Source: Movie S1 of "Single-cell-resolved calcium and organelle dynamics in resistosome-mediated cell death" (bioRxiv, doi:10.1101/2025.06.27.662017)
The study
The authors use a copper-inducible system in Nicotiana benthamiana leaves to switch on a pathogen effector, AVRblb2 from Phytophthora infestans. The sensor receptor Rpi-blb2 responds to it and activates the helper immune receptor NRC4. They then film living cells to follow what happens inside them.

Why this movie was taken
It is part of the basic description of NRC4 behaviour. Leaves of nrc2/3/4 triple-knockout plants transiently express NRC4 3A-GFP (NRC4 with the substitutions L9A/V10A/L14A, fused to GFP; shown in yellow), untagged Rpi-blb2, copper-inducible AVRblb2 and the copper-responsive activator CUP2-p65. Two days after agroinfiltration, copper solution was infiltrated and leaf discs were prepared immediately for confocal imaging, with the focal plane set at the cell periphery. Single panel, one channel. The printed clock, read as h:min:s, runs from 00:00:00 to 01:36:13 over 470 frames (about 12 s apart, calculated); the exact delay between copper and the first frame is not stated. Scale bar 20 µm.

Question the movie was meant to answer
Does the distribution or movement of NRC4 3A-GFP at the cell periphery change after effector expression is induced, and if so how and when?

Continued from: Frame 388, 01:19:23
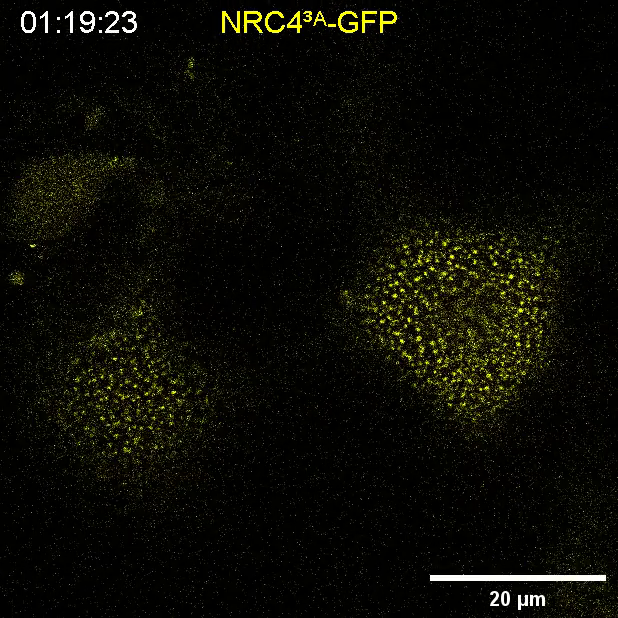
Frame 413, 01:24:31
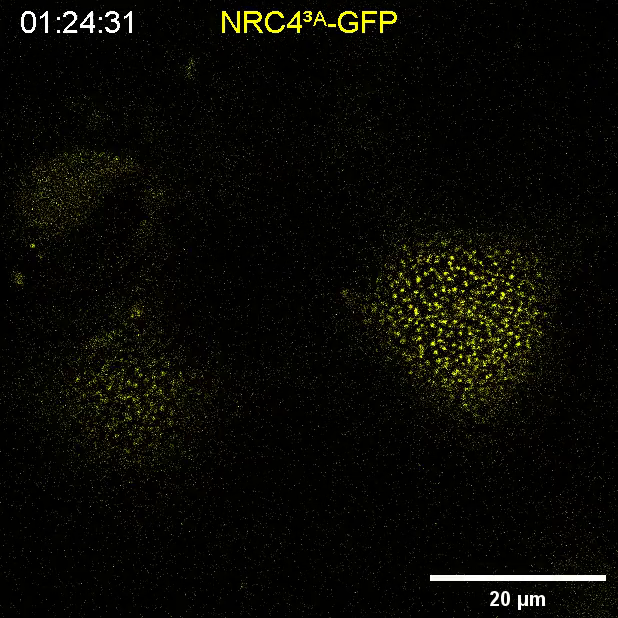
The NRC4 assemblies persist through this interval as a stable layer, with no sign of dispersal or rearrangement. In the remodelling cell, the hazy middle lasts to 1:20:13, then shrinks. NRC4 3A-GFP puncta occupy most of it by 1:22:04, a little haze lingers at 1:22:53, and by 1:24:31 discrete spots fill it, about as large and as widely spaced as those nearer the rim. Meanwhile the patch narrows from about 22 to 19 µm, the lower patch's puncta fade and the smooth patch dims. The plane has therefore probably moved back outward through the domed cortex, supporting the earlier reading that the central puncta never dissolved.

The puncta are the same ones throughout: about three-quarters of those at 1:19:23 can be matched five minutes later to within a quarter of a micrometre, against about one in ten by chance, and they neither merge into larger bodies nor clear from any region. Clusters fixed this firmly are probably anchored, and turn over little on this time scale; their brightness rises only slightly, so growth may be slowing.

No coarse strand crosses the middle while it is hazy. If that haze includes soluble receptor, streaming may have weakened, but views nearly a minute apart could miss brief strands. The sharp-edged patch still shows no punctate field.

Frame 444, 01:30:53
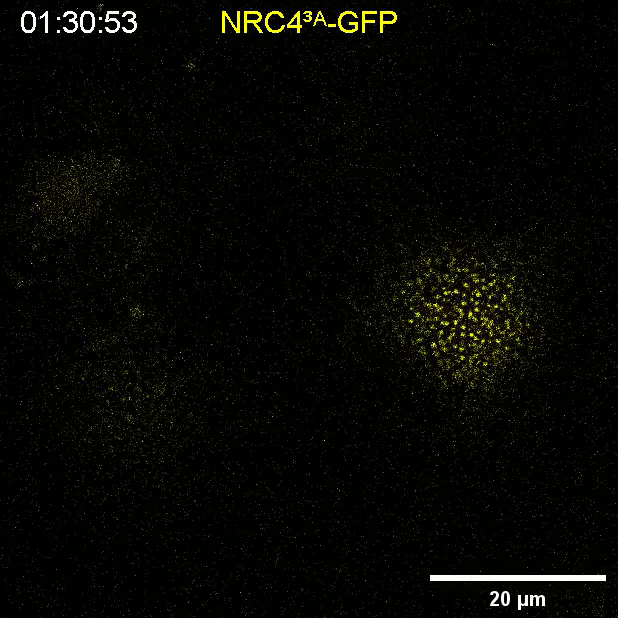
The NRC4 assemblies hold steady, with no visible new sites and no breakdown. In the remodelling cell, NRC4 3A-GFP puncta keep roughly the same size and spacing through 1:29:51. The field narrows slightly at 1:27:48, recovers a minute later, then shrinks quickly to about 14 µm by 1:30:53. The spots still visible there remain discrete, with dark gaps between them. Because the lower patch's puncta fade to haze and the smooth patch and anchored bodies dim over the same last two minutes, the plane has probably drifted outward through the domed cortex again. Synchronous dissolution in both patches is less likely, though bleaching may contribute.

No hazy middle or strand appears, but with the plane probably so close to the membrane, this says little about the soluble pool or streaming beneath. The puncta occupy fixed sites: most of those at 1:24:31 are still there at 1:27:48 and, where the field remains in view, at 1:30:53. They have not coarsened, and while the plane is favourable their brightness barely changes, so assembly is near a plateau. Clusters anchored about 0.8 µm apart would rarely meet, which explains why they do not merge.

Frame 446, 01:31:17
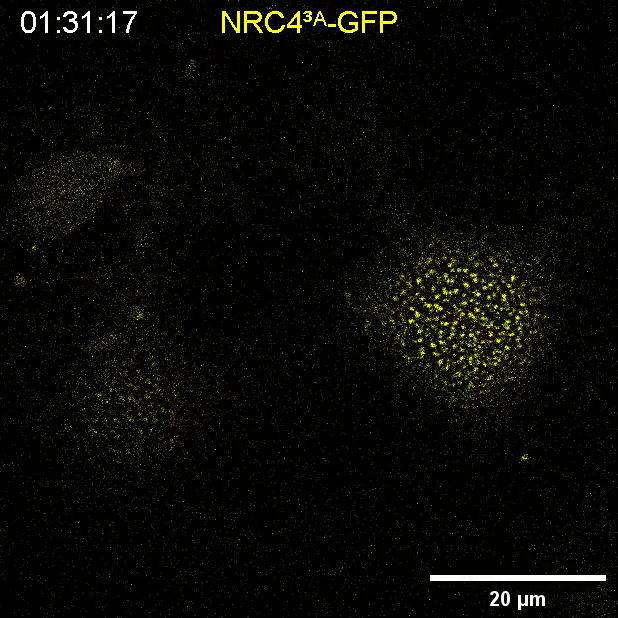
The NRC4 assemblies were still in place while their signal was weak, so the loss at 1:30:53 was a loss of view rather than breakdown. Within 24 s the NRC4 3A-GFP field widens from about 14 to 17 µm and its puncta sharpen, mostly in the last 12 s. The lower patch's puncta, the smooth patch and the anchored bodies return together, so the plane has probably moved back into the domed cortex; new assembly would hardly be so fast or so synchronous.

The returning puncta occupy the sites they held before: about seven in ten are matched across these 24 s to within a quarter of a micrometre, against about one in eight by chance. This firmly supports immobile, probably membrane-anchored clusters.

A lone spot under 1 µm appears below the remodelling cell. A fainter cluster lay about 3 µm away 12 s earlier, so it could be a body carried by streaming, but two views cannot establish that. The sharp-edged patch remains without puncta.

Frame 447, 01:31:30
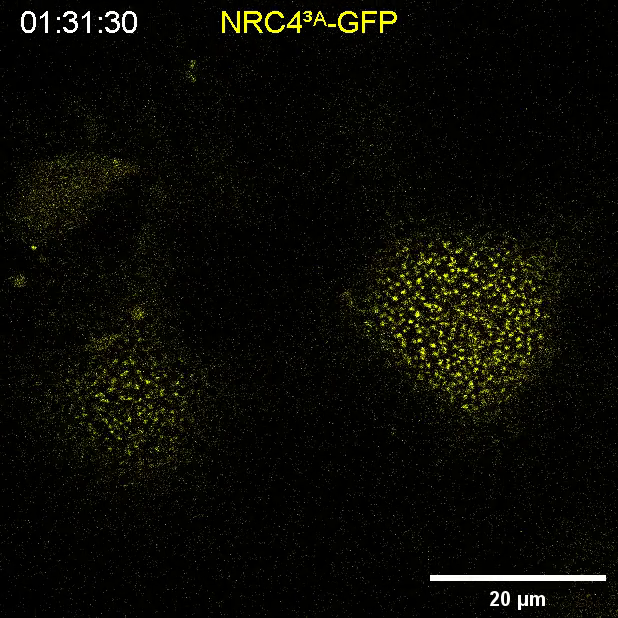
The NRC4 assemblies stay in place while more of the punctate layer comes into view. In 13 s the NRC4 3A-GFP field in the remodelling cell widens from about 16–17 to 19–20 µm, with crisp puncta now out to its rim. Just off its middle, the spots give way to finer, slightly streaky grain. The lower patch's puncta sharpen too, so the plane is probably still sinking through the domed cortex, beginning to pass beneath the membrane layer at its top. Assembly on this scale in both patches within 13 s is unlikely.

Nearly eight in ten puncta keep their places to within a quarter of a micrometre, about six times the chance rate, so the field moves as one sheet with the tissue. That again points to anchored clusters.

The lone spot below the cell has gone. A body carried by streaming would fit, as would one left above the sinking plane, so this does not show that streaming continues. The sharp-edged patch gains a clearer outline but no puncta, still without a comparable response.

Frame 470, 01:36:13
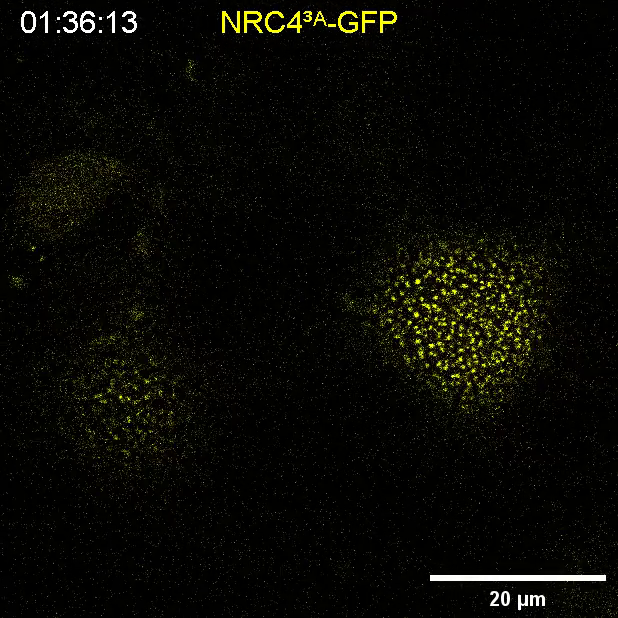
The NRC4 assemblies last to the end of the film. In the remodelling cell, the streaky grain near the middle gives way to discrete NRC4 3A-GFP puncta by about 1:34, while the field narrows from about 19–20 to 18 µm and the lower patch fades, so the plane has probably moved slightly outward again. Nearly eight in ten puncta keep their places over these five minutes, and they brighten a little while the smooth patch dims, so modest recruitment into fixed sites probably continues.

Small bodies still move nearby. Single spots appear just below this cell at 1:32:44, 1:32:56, 1:33:33 and 1:33:57, shifting by several micrometres between views. If the first two are one body, it travels about 3.6 µm in 12 s, roughly 0.3 µm per second, which suggests that transport continues beside the fixed puncta, though not certainly in the same cell.

Overall, NRC4 was carried by streaming cytoplasm at first. Fixed points became detectable at about 35–40 min, while strands still moved, and strengthened gradually into a full field by about 54 min, at a similar pace in the lower patch. The sharp-edged patch never developed puncta, and no cell visibly collapsed, as expected if the 3A substitutions weaken killing.

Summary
In these leaf epidermal cells, Rpi-blb2 detects AVRblb2 and activates its helper NRC4. Related helpers form membrane puncta when activated (PMC9975940); the 3A substitutions reduce killing by autoactive NRC4 without abolishing it (PMC6944444). To about 33 min, NRC4 3A-GFP behaved as a soluble protein in bands and rings that often re-formed within a minute, probably carried by actin–myosin streaming. A faint grain fixed in place became detectable at about 35–40 min. Points were visible by 43–46 min, lay beside a streaming strand at 49:39–52:00, and filled the patch by 53:32. The lower patch gained puncta at a similar pace, clear by about 55 min. The puncta, about half a micrometre wide and 0.8 µm apart, then stayed at fixed sites and brightened, quickly to about 1:20 and slowly after. Repeated fading and return across patches fits focal drift through a domed cortex. The sharp-edged patch gained no puncta, and no cell visibly collapsed.

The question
Yes, in two of the three main patches: NRC4 3A-GFP changes from a diffuse, streaming pool (00:00:00, 00:24:12) to a lasting field of puncta (53:32; both patches by about 55 min). The change is gradual, overlapping with streaming for over ten minutes, and its timing is on film time only, since the delay after copper is not stated. Movement changes too: strands turn over in under a minute, whereas the puncta are immobile. About 70–85% can be matched within a quarter of a micrometre across several minutes when focus allows, against about 12% by chance, and many hold for over 25 min. Without a no-copper control or a membrane marker, the cause, the membrane location and resistosome identity remain inferred.

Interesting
1. Two patches respond nearly in step, while the sharp-edged one never does. Its weak texture is fixed from the start and only fades, with no streaming strands, so it may be a different plane, cell type or fluorescent structure rather than a non-responding cell. The two responding patches may even belong to one lobed cell. Tagged AVRblb2 and Rpi-blb2, a membrane marker and z-stacks would test this.

2. The puncta grow at sites chosen early, without wandering or merging. Immobility is well supported; what holds them is unknown. The cell wall, cytoskeleton or ER contact sites are candidates. FRAP would show whether receptor exchanges, and actin or microtubule disruption would test the anchors.

3. Coarse NRC4 strands disappear after about 53 min, and the hazy middle at 01:19:23 shows no detectable movement. Depletion of the soluble pool is the likelier reason. In the companion film with free cytosolic mRFP (Movie S2), mRFP strands kept turning over after 3A puncta formed, while NRC4 stopped following them. Moving spots at 1:32:44–1:33:57 here agree. Whether killing-competent NRC4 stops streaming needs the same marker with the wild-type receptor.

